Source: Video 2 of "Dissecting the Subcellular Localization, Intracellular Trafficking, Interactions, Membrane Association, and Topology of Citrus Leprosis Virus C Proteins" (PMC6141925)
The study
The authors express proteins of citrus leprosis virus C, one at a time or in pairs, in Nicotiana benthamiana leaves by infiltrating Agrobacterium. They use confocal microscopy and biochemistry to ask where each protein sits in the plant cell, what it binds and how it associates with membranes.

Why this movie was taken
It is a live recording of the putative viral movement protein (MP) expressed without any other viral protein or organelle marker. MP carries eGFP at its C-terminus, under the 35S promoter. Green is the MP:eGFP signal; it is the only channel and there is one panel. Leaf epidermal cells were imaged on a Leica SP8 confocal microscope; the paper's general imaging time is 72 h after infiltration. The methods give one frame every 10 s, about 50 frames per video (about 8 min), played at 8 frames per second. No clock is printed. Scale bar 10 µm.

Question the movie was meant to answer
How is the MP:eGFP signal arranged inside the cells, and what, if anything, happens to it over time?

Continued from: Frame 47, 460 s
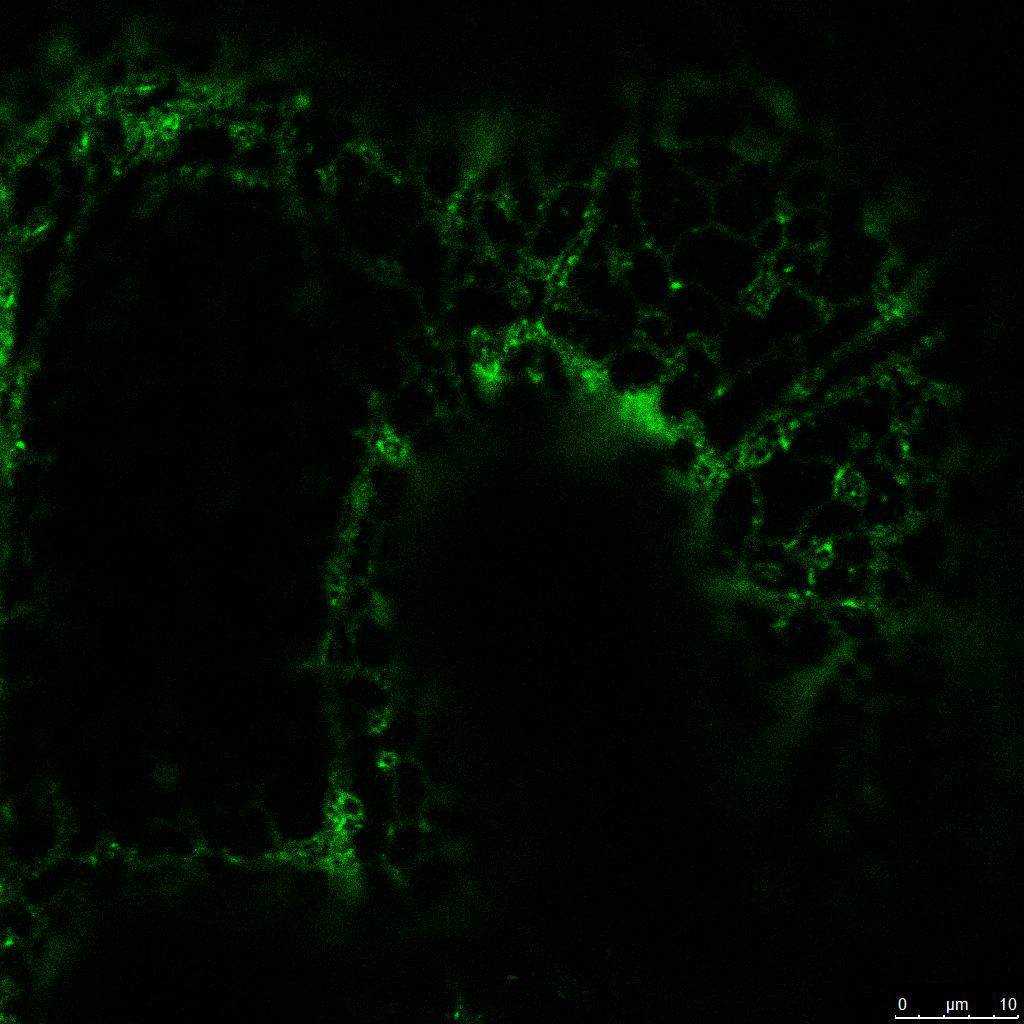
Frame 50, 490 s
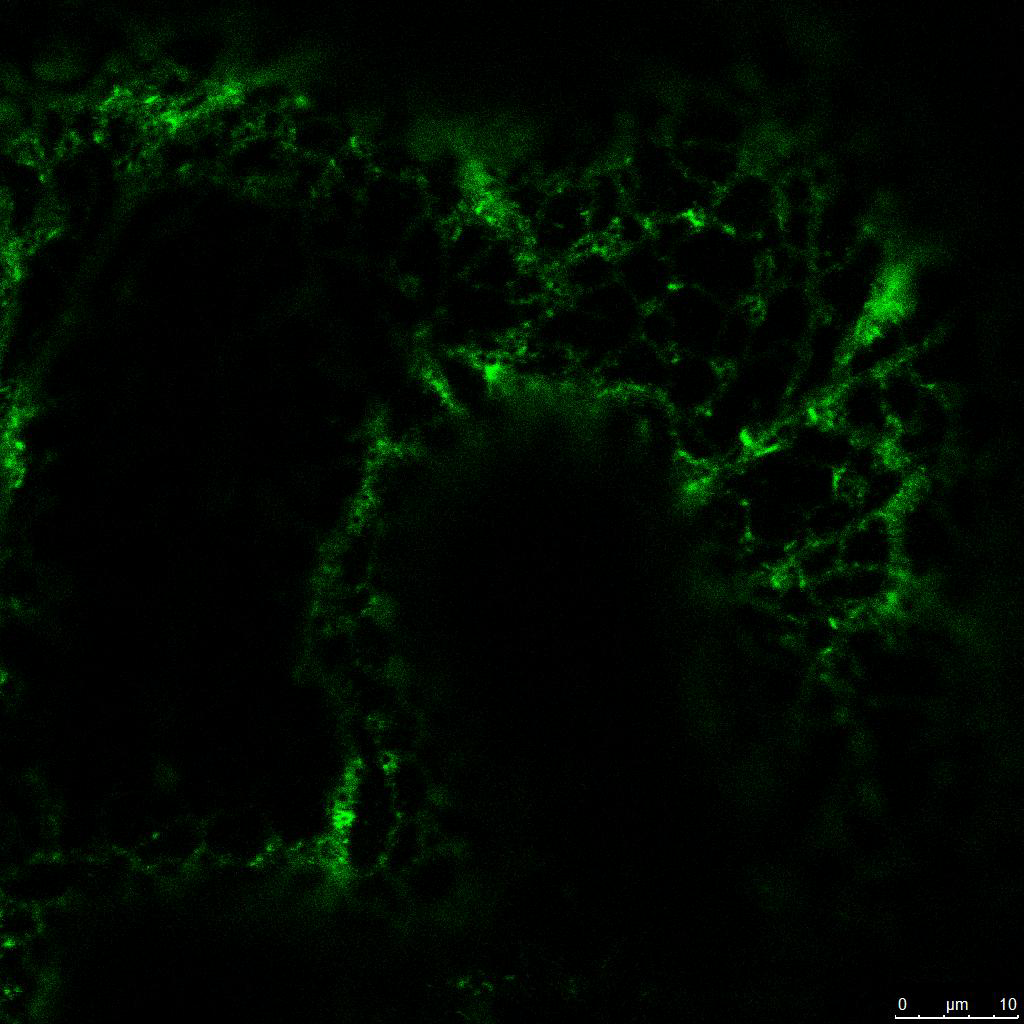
The neighbouring cell disperses the packed body on its curved strand and rebuilds the trunk beside it, so loading of MP-bearing membrane keeps switching place, probably as actomyosin streaming redirects ER. The body blurs at 470 s and thins to a lacy strand by 490 s, either spreading or sinking deeper. The trunk's diverging strands draw together at 470 s, and a dense mass about 9 µm long fills its far end by 490 s. A blurred patch beyond that end at 470–480 s suggests the mass came in from there, out of focus, rather than back from the body, though its source is not seen. Short bright rods come and go near the trunk's base, and a strand thickens around the lobe's outer edge.

At the left cell's lower corner, the MP ring gives way to a perforated ribbon about 9 µm long, so that ring was temporary. The bright knot stays put, having held its place since the first frame, and the 3 µm ring persists, partly opened. After eight minutes MP still occupies a mobile, ER-like network with a few persistent sites, without progressive collection at them; whether these are plasmodesmata remains untested.

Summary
MP:eGFP, made without other viral proteins, labels a cortical network that resembles ER, which in plant cells is remodelled by actin and myosin around fixed nodes (PMC7094074). At 0 s it outlines mesh, a roughly 50 µm strand and bright knots. The strand breaks within 10–40 s, while mesh over the left cell fades to a rim around a probable vacuole as focus apparently sinks and the neighbouring region comes into focus.

MP-bearing membrane then alternates between open mesh, bundled strands and perforated, sheet-like masses. A right-hand strand, faint at first, brightens from 60 s and frays by 180–200 s. A mass closes by 260 s and disperses by 280 s. From 310 to 360 s, membrane packs and streams along the left cell's upper edge. From 390 s, the neighbouring region loads a packet onto a curved strand. It advances in two steps of about 7 µm each (410–420 and 430–440 s) with a pause between, averaging about 0.5 µm/s, then spreads or sinks by 490 s. One bright knot stays within 1 µm of its place in the tissue for all 490 s. Streaming past tethered sites would explain this, although actin is unlabelled.

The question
The movie answers the question partly. It clearly shows MP:eGFP in a cortical mesh, strands, perforated masses and small knots or rings (0, 200, 400 s), and it shows this arrangement being continually and reversibly rebuilt (200, 350, 400, 490 s). The packet's advance from 410 to 440 s, as the trunk behind it empties, is the best evidence for directed transport; its step speed lies within the 0.6–1.5 µm/s mean for several organelles and a flow tracer in this species (PMC4591342). MP neither disappears overall nor progressively collects at the bright knot. Alone, the movie cannot identify the compartment as ER, the tracks as actin or the knots as plasmodesmata, because there is no second marker. The companion Movie S4, which pairs MP:eGFP with an ER marker and probably shows the same neighbouring cell enlarged, supports ER: 80–89% of the brightest MP signal lies on the marked network, against 31–40% when the two are offset. MP is not spread evenly along it, so bright structures here need not be ER sheet alone. Focus changes and 10 s sampling also leave many individual movements, and transfer between cells, unresolved.

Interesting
First, persistent knots sit within moving mesh (100, 300, 490 s). They could be ER–plasma membrane contact sites, where SYT1 forms stable spots on stationary ER (PMC5100027), or plasmodesmata, since in other work this MP co-localized with 92% of stained plasmodesmata (PMC7859179). I am sure that one persists throughout, but unsure what it is. Aniline blue, PDLP1 or SYT1 markers would identify such sites, and photobleaching would show whether MP exchanges there.

Second, membrane repeatedly packs into perforated masses and disperses within tens of seconds (250–280, 390–490 s). This suggests uneven streaming rather than stable aggregation. I am confident of the reversibility, less so of the mechanism. Imaging an ER-lumen marker with Lifeact at higher frame rates, with and without latrunculin B, would test it; the ER marker without MP would show whether MP alters packing.

Third, rods and rings about 3 µm across appear. Some are brief (380 s), but one tail lasts from 120 to about 240 s, and one ring from about 280 to 490 s, deforming but staying in place. They could be tubules, curled membrane, filamentous MP assemblies, as the authors call similar structures in Movie S4, or overexpression artefacts. In Movie S4 the brightest MP spots carry about 6–9 times the MP of the surrounding mesh but only about twice the ER marker, which favours local MP assembly on ER. I am unsure. Correlative electron microscopy, weaker expression and monomeric GFP could separate these.

